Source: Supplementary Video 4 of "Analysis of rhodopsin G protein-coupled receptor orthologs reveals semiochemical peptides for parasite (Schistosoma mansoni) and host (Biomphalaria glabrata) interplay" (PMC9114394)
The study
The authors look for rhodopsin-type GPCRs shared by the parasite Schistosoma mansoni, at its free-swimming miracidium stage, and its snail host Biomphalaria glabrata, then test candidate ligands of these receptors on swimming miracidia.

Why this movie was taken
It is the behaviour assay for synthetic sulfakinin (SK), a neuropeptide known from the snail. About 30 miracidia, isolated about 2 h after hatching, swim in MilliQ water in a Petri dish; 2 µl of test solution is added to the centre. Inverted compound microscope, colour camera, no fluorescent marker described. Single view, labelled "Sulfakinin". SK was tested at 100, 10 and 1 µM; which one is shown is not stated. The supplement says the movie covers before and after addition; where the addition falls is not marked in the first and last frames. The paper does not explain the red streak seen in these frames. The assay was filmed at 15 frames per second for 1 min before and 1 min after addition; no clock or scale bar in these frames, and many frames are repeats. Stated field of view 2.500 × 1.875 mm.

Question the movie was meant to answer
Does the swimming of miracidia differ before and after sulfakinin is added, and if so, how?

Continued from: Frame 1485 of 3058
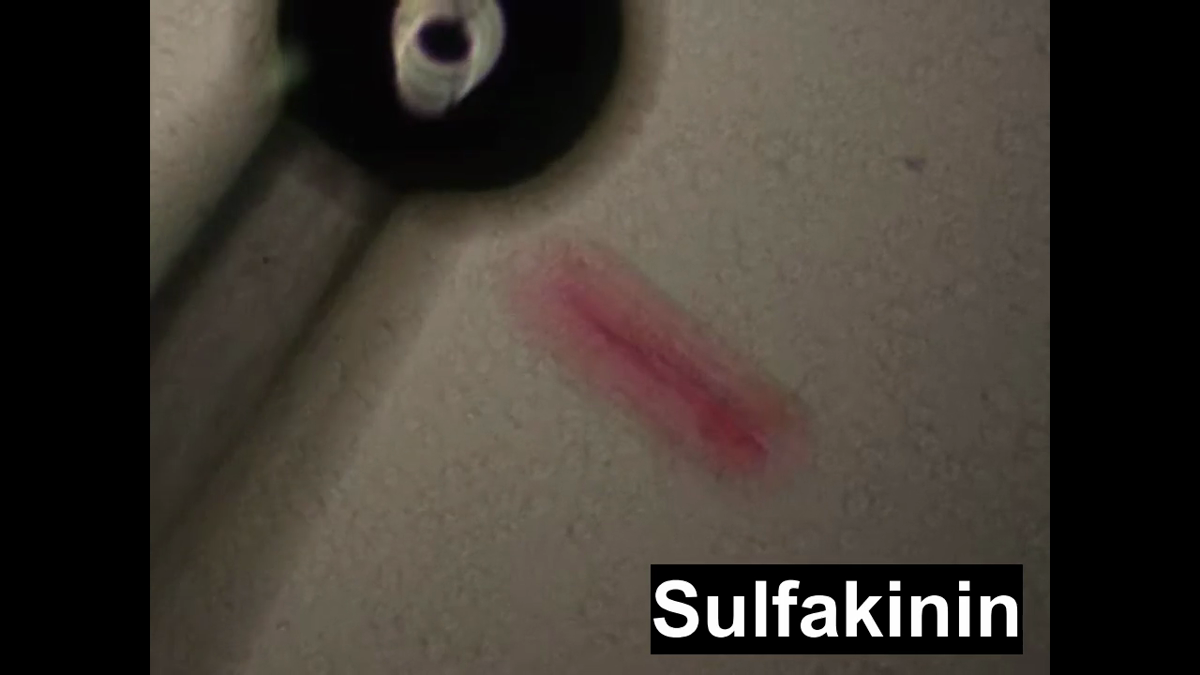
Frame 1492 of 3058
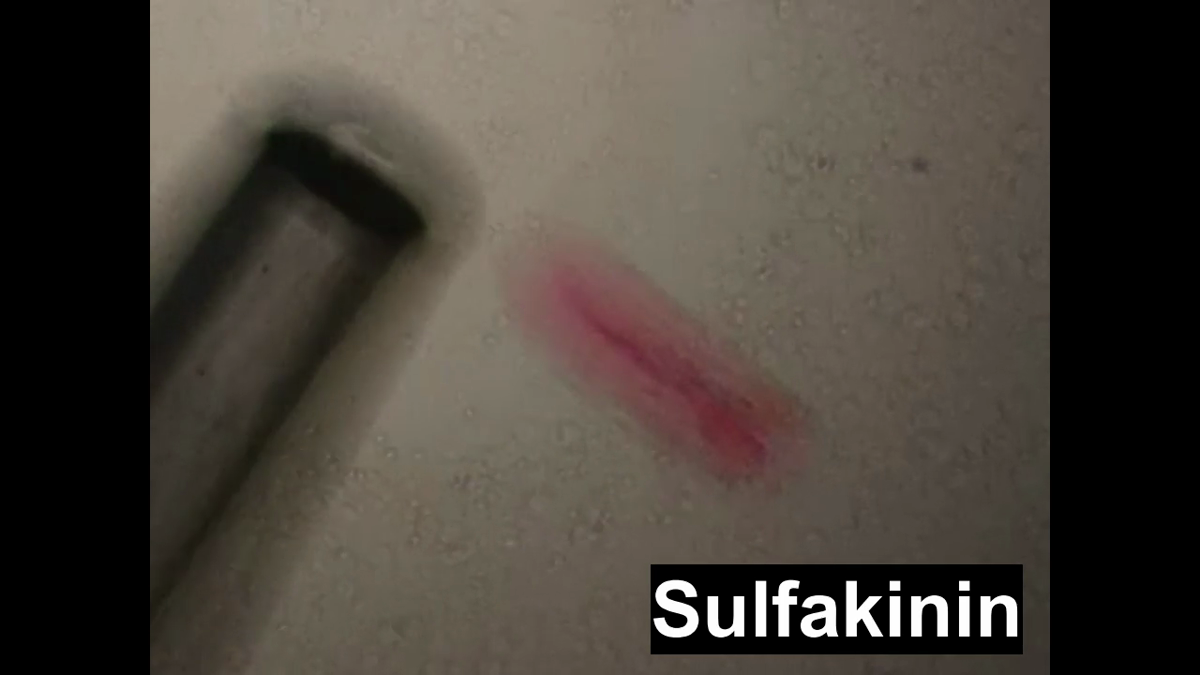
Sulfakinin solution has now almost certainly entered the water, so the exposure period starts here. At the very beginning of the interval the dark disc vanishes, baring a blunt pipette tip about 0.5 mm wide while the shaft stays nearly in place, as expected when a hanging drop merges with the dish water. At the same moment the fine granules around the drop's former position are swept away and the water there becomes smooth. A broken meniscus alone would not be expected to clear them.

The spreading liquid has acted mainly on the layer that holds those granules, probably at or near the surface. Specks beyond the streak and beneath the shaft shift only about 0.02 mm. The colourless peptide has therefore probably spread fast and sideways in that layer, and larvae swimming deeper may meet it later, by mixing or by swimming up into it. A 0.95 mm sphere would hold only about 0.45 µl at the stated scale, so the delivered dose is uncertain.

No miracidium can be identified in the open water, so there is no behavioural response to judge yet.

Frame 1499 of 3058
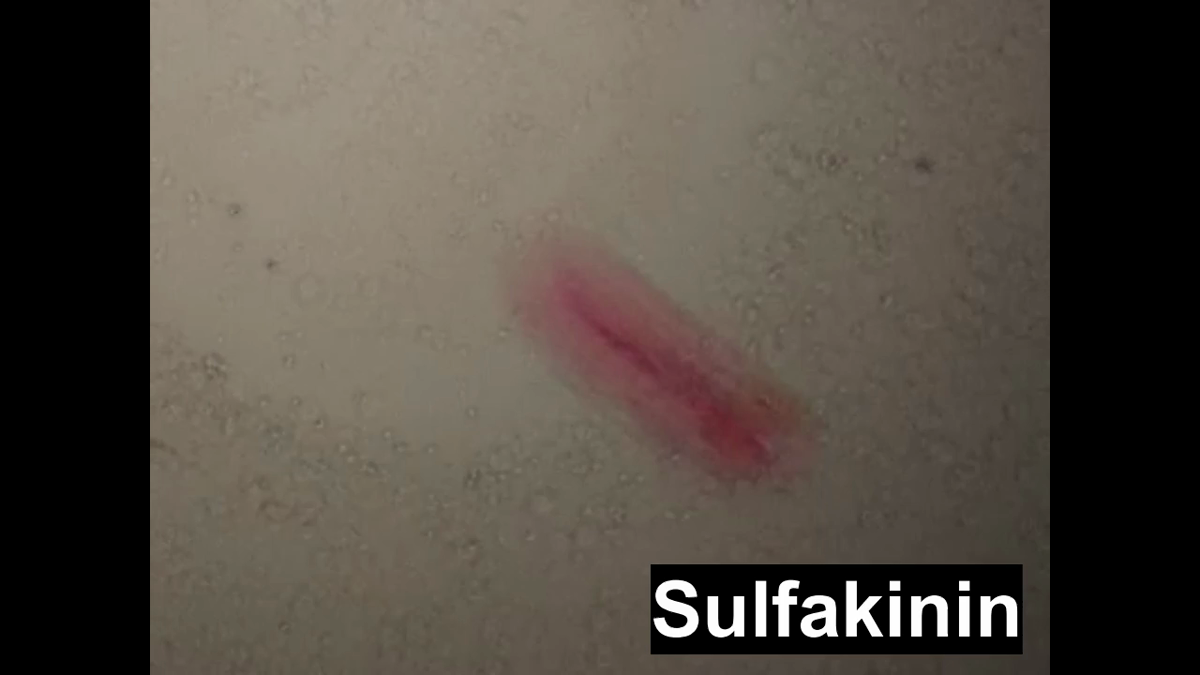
The dosing step is finished, and the miracidia are in the post-sulfakinin period. The pipette is gone at the very start of the interval, near the movie's midpoint. It leaves behind a smooth patch, nearly free of granules, that reaches about 1 mm from where the drop hung, with the granules crowded beyond its margin. Liquid spreading outward from the drop would leave such a footprint, so the patch probably marks where the peptide solution first went.

Deeper water was pushed much less. One of the paired specks now lies about 0.1 mm farther from the drop than before the shaft covered it, its partner has moved only about 0.02 mm, and both then hardly move. The push was brief, with no lasting current at their depth.

The water formerly hidden by the shaft holds no identifiable larva, nor does the rest of the field. With some 0.3 s observed and visits already sparse, this is neither avoidance nor loss of swimming. The colourless peptide is probably still uneven, strongest within the patch, and a larva must enter it, or mixing must bring it down, before any receptor-driven response.

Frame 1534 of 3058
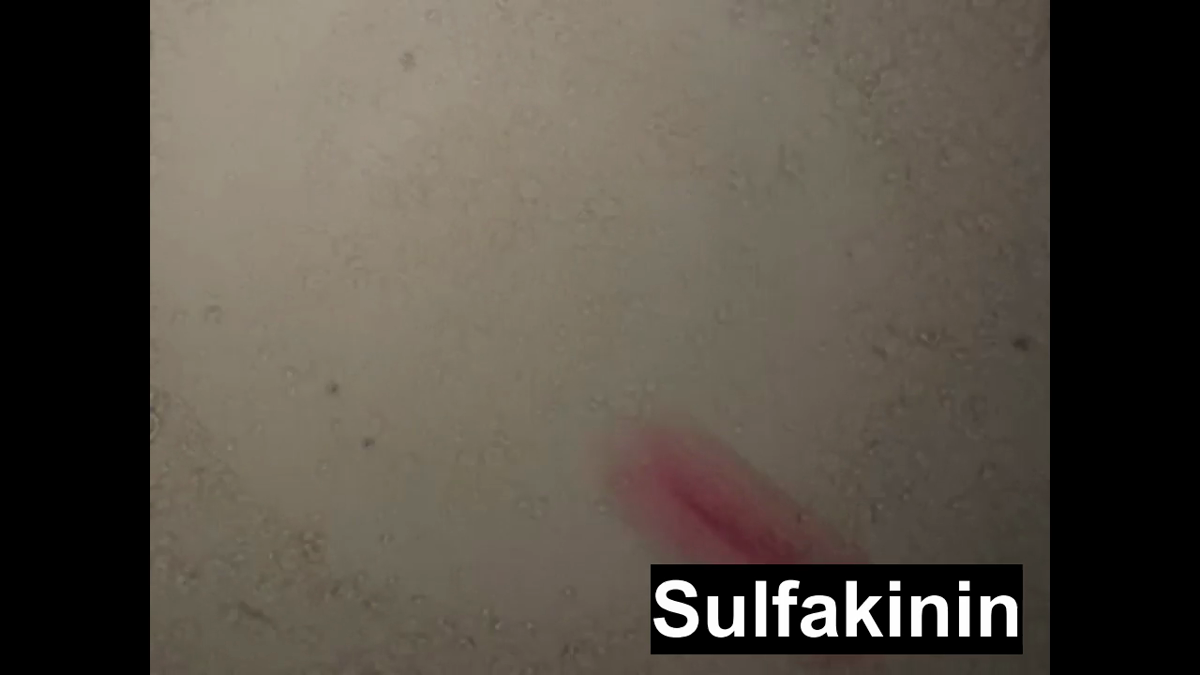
No miracidium can be identified during these roughly 1.4 s, so the larvae show neither a response to sulfakinin nor a loss of swimming. For most of that time the specks hold almost still, showing that withdrawing the pipette left no lasting current at their depth, and the smooth patch made by the drop keeps its outline.

Then, within about half a second, the streak, the specks on both sides of it, the granules and the smooth patch all shift together by about 0.56 mm. Their spacing is preserved, so the dish is being moved under the objective, not the peptide driving a flow. The shift carries the cleared patch farther into view, so the experimenter is probably bringing the dosed water under observation.

The water that received the drop is therefore watched more completely than before, but the field now covers a different patch of dish. Later visit counts will not match the baseline exactly, and the move could itself mix the peptide or disturb larvae mechanically.

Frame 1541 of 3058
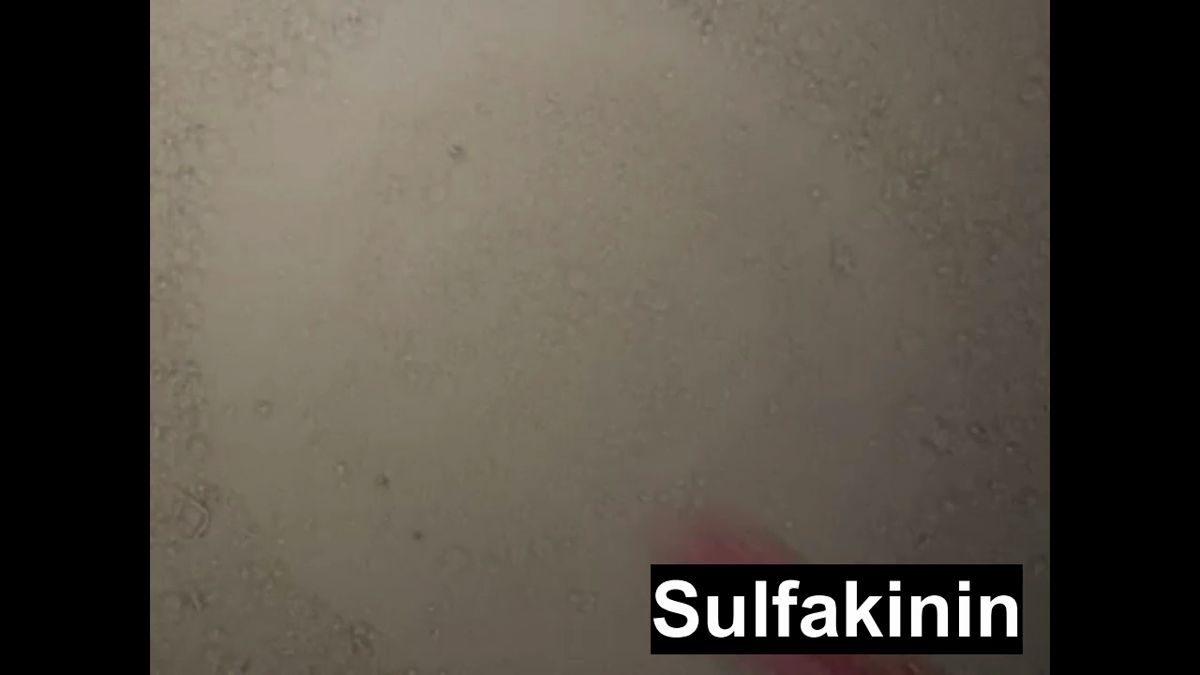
The miracidia still give no readable answer to sulfakinin, because none can be identified in the field and the dish itself is still moving. The streak, the paired specks, a third speck farther off and the granules all shift together by about 0.3 mm in some 0.3 s. The pair's spacing stays within a few micrometres, so neither a current from the drop nor swimming explains this. The travel continues in one direction and brings the drop's cleared patch close to the middle of the view, so it looks like deliberate centring on the dosed water.

The speck beyond the streak has been carried out of view, and a rounded outline about 0.1 mm across at the field's edge fits debris carried in with the dish rather than a swimmer. Nearly the whole cleared patch can now be seen, ringed by granules, and this freshly exposed water holds no recognisable larva. Until the dish settles, any larva's apparent speed and heading would include the dish's own motion.

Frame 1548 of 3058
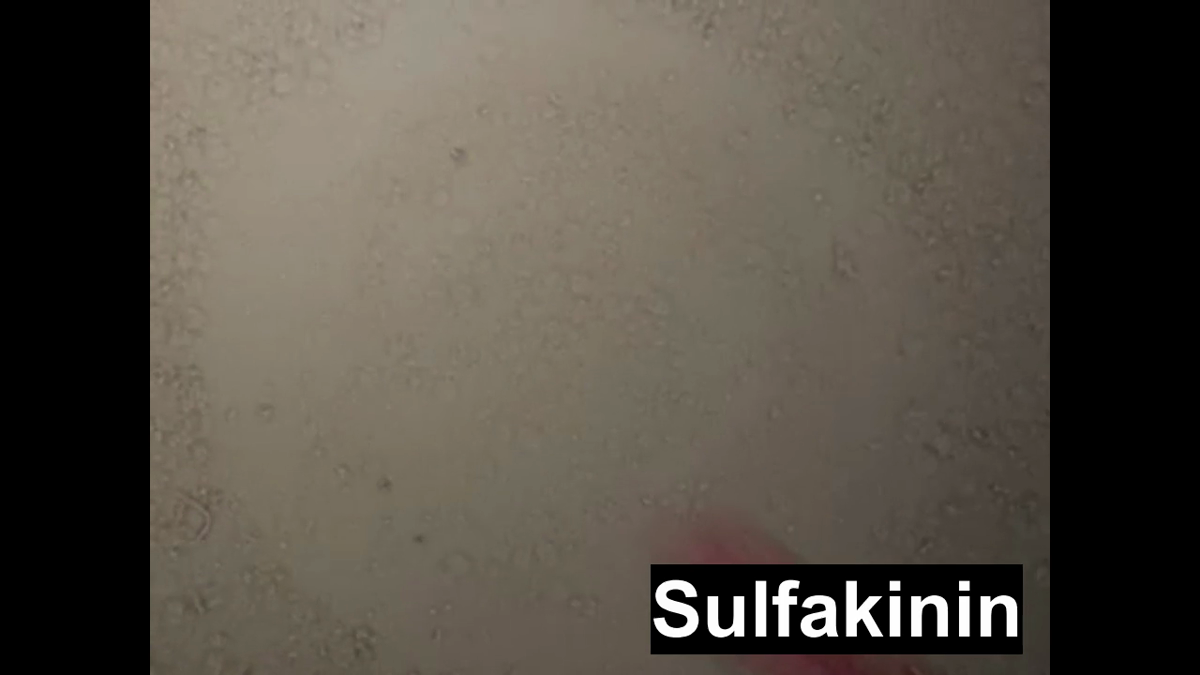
The miracidia still show no response to sulfakinin, because no swimming larva can be identified anywhere in the field during these roughly 0.3 s. What has changed is that the dish has almost come to rest. The paired specks near the former tip, a third speck farther off and the background granules all creep the same way by only about 10 µm, against about 0.3 mm in the previous interval. The rounded outline at the field's edge moves with them, which supports debris rather than a swimmer.

The specks, which drifted freely earlier, now stop along with the granules, so the repositioning has left no obvious sloshing at their depth. Mixing there is probably weak, and any colourless peptide may remain patchy near its release site. A larva's own movement could now be read again, but the baseline visits were seconds apart, so this short empty spell shows neither avoidance nor stopped swimming.

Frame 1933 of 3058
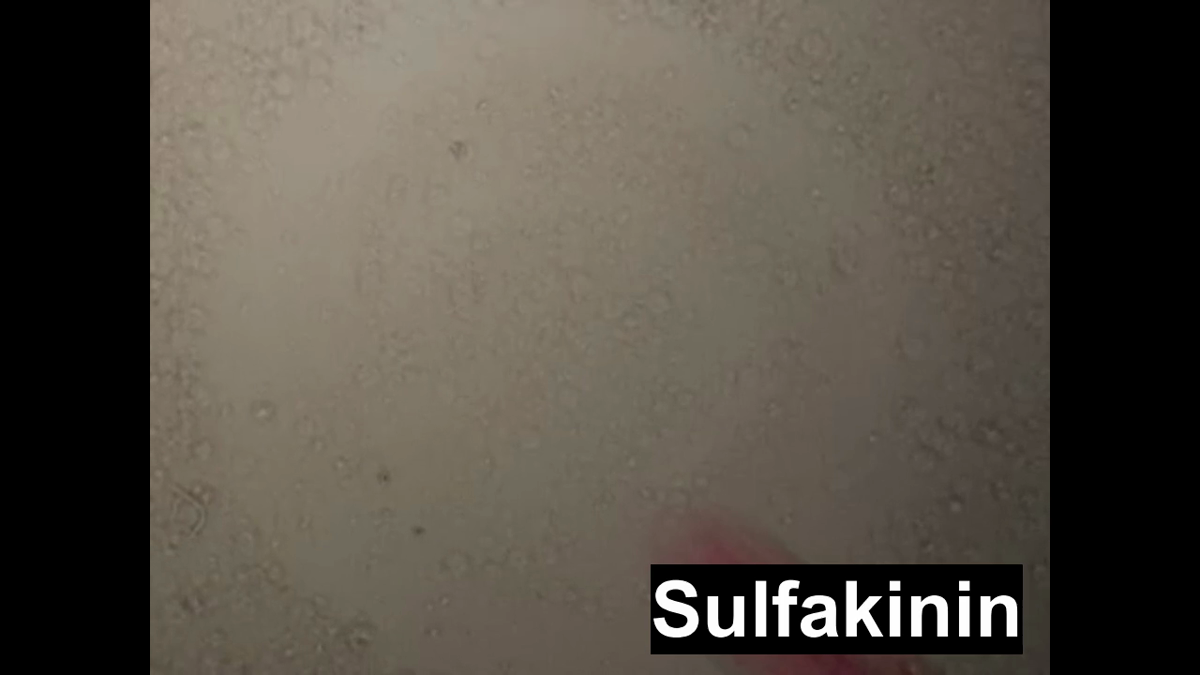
The first miracidia seen after dosing swim through normally, so sulfakinin has not stopped them. The field stays empty until about 16 s after the drop merged, a gap no longer than one already seen before dosing. Then one larva enters at the side of the paired specks and crosses the whole cleared patch, passing within about 0.3 mm of its centre. It keeps an almost straight course at about 1.25 mm/s, within the baseline range, with an extended body, and leaves after about 1.5 s. In the same second another enters from the far edge at about 0.8 mm/s, then is lost near the label, either turning behind it or leaving focus.

The crossing larva did not turn, slow or settle in the water most likely to hold peptide. This argues against a rapid, strong arrest or attraction at the tested dose, though the peptide may by then have been too dilute at its depth, or have lain in a layer above it.

The water is nearly still: the paired specks shift by only about 20 µm, so both animals propel themselves. The patch keeps its outline, so the dosed layer is not being stirred strongly.

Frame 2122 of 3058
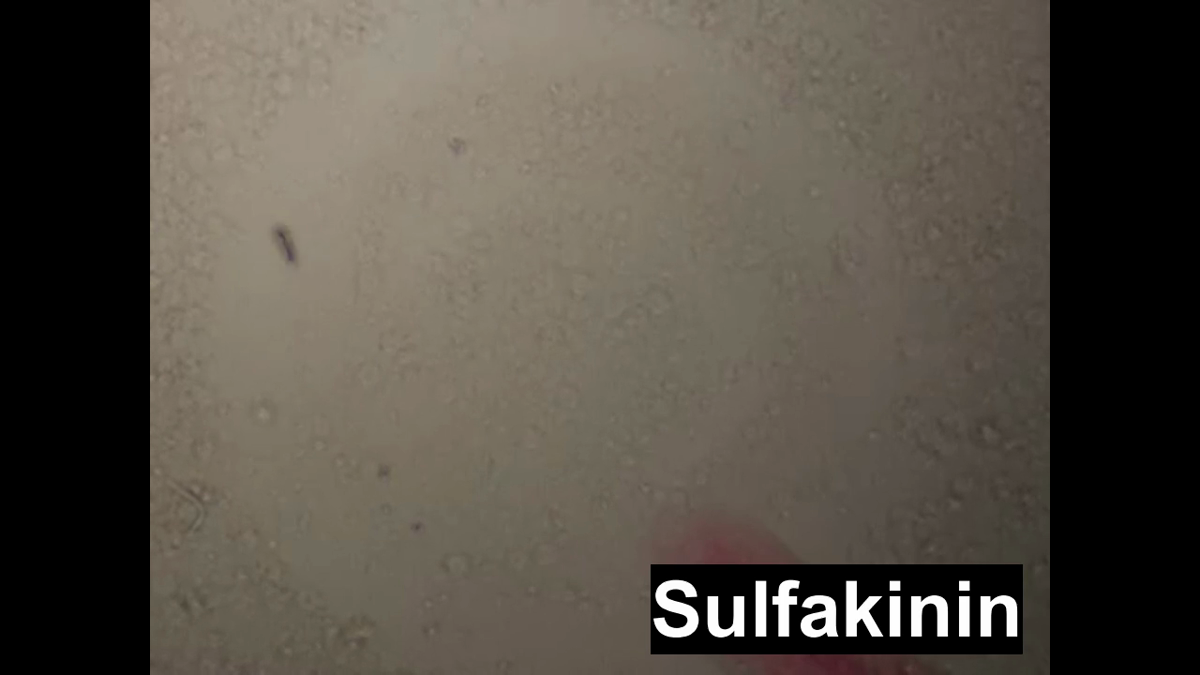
The miracidia go on swimming at ordinary speeds about 18–25 s after the drop merged, so sulfakinin has not abolished their movement. One larva dips in and out along an edge, returns about a second later farther along it and cuts across the margin of the cleared patch at about 1.2 mm/s. Before it leaves, a second is already swimming from the far edge toward the label at about 1.1 mm/s. Because the two are in view together, these are different animals on nearly straight paths, not one larva turning back.

After a pause of about 2 s, apart from brief grazes at the edge, a third enters and swims through the patch on the side of the paired specks, averaging about 0.9 mm/s. For one sample it looks compact, only about 0.07–0.09 mm long, and advances at roughly half its usual rate; by the current frame it is about 0.11 mm long again and moving on. It may have contracted or briefly tipped toward the objective.

The specks move by no more than about 20 µm, so the larvae propel themselves. Visits are now closer together than in most of the baseline, but none has settled in the patch.

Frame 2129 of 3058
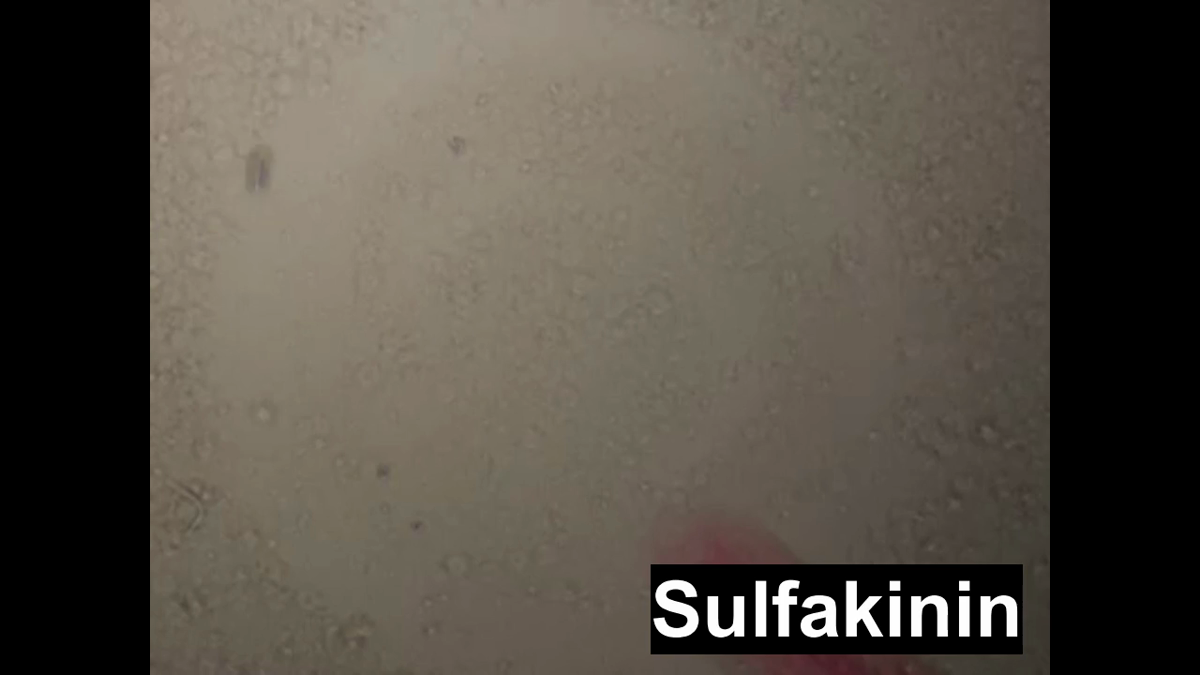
A miracidium is swimming steadily at an ordinary pace about 25 s after the drop merged, so this larva is not lastingly slowed or stopped. It advances about 0.22 mm in some 0.3 s, nearly along its own long axis. That is a net speed of about 0.8 mm/s, within the baseline range, so the slower, compact moment just before was brief.

The specks stay almost in place, which makes ciliary propulsion the likely cause. The larva's body axis ends rotated by roughly 20° and remains extended, fitting a gentle body-wall bend during forward swimming rather than contraction or tight circling. Its doubled outline could be frame blending, so the small turn is uncertain.

The larva is moving outward through the drop's cleared patch, from about 0.8 to 0.95 mm from its centre, which brings it to the margin. Its overall course through the patch is nearly straight, so this is better read as completing a passage than as avoidance. It has swum through water likely to hold some sulfakinin, but the concentration at its depth is unknown.

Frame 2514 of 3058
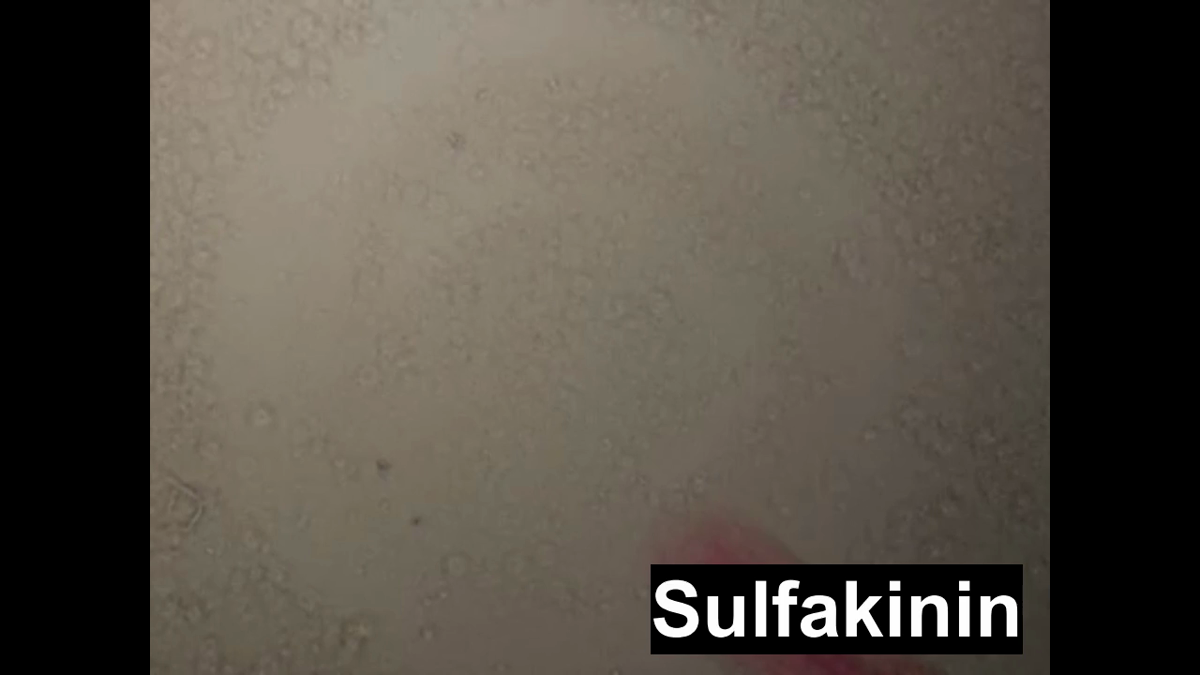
One miracidium now turns back repeatedly in and around the dosed water, roughly 36–40 s after the drop merged, the first sign of anything beyond straight passage. It enters from the far edge, swims into the cleared patch to about 0.5 mm from its centre, swings round, heads back toward the margin and makes a second, smaller loop there before leaving where it came in. Over about 4 s it turns at about 165° per second, against about 70° per second in the baseline passages, while its speed stays near 0.8 mm/s. Other work reports increased turning when miracidia meet snail-conditioned water or an active snail peptide [PMC6358113], so a local search triggered by sulfakinin is possible. This is one animal, and an unstimulated larva also wavered and turned, so chance is not excluded.

At one sharp turn its body looks only about 0.08 mm long, then about 0.15 mm again a quarter of a second later. That is a momentary contraction or tilt, not a lasting change of posture.

The larva followed earlier has left. At least four others pass the far side or corner, mostly outside the patch, after a gap of about 5 s, and none settles. The specks shift only 10–15 µm, so all of them propel themselves.

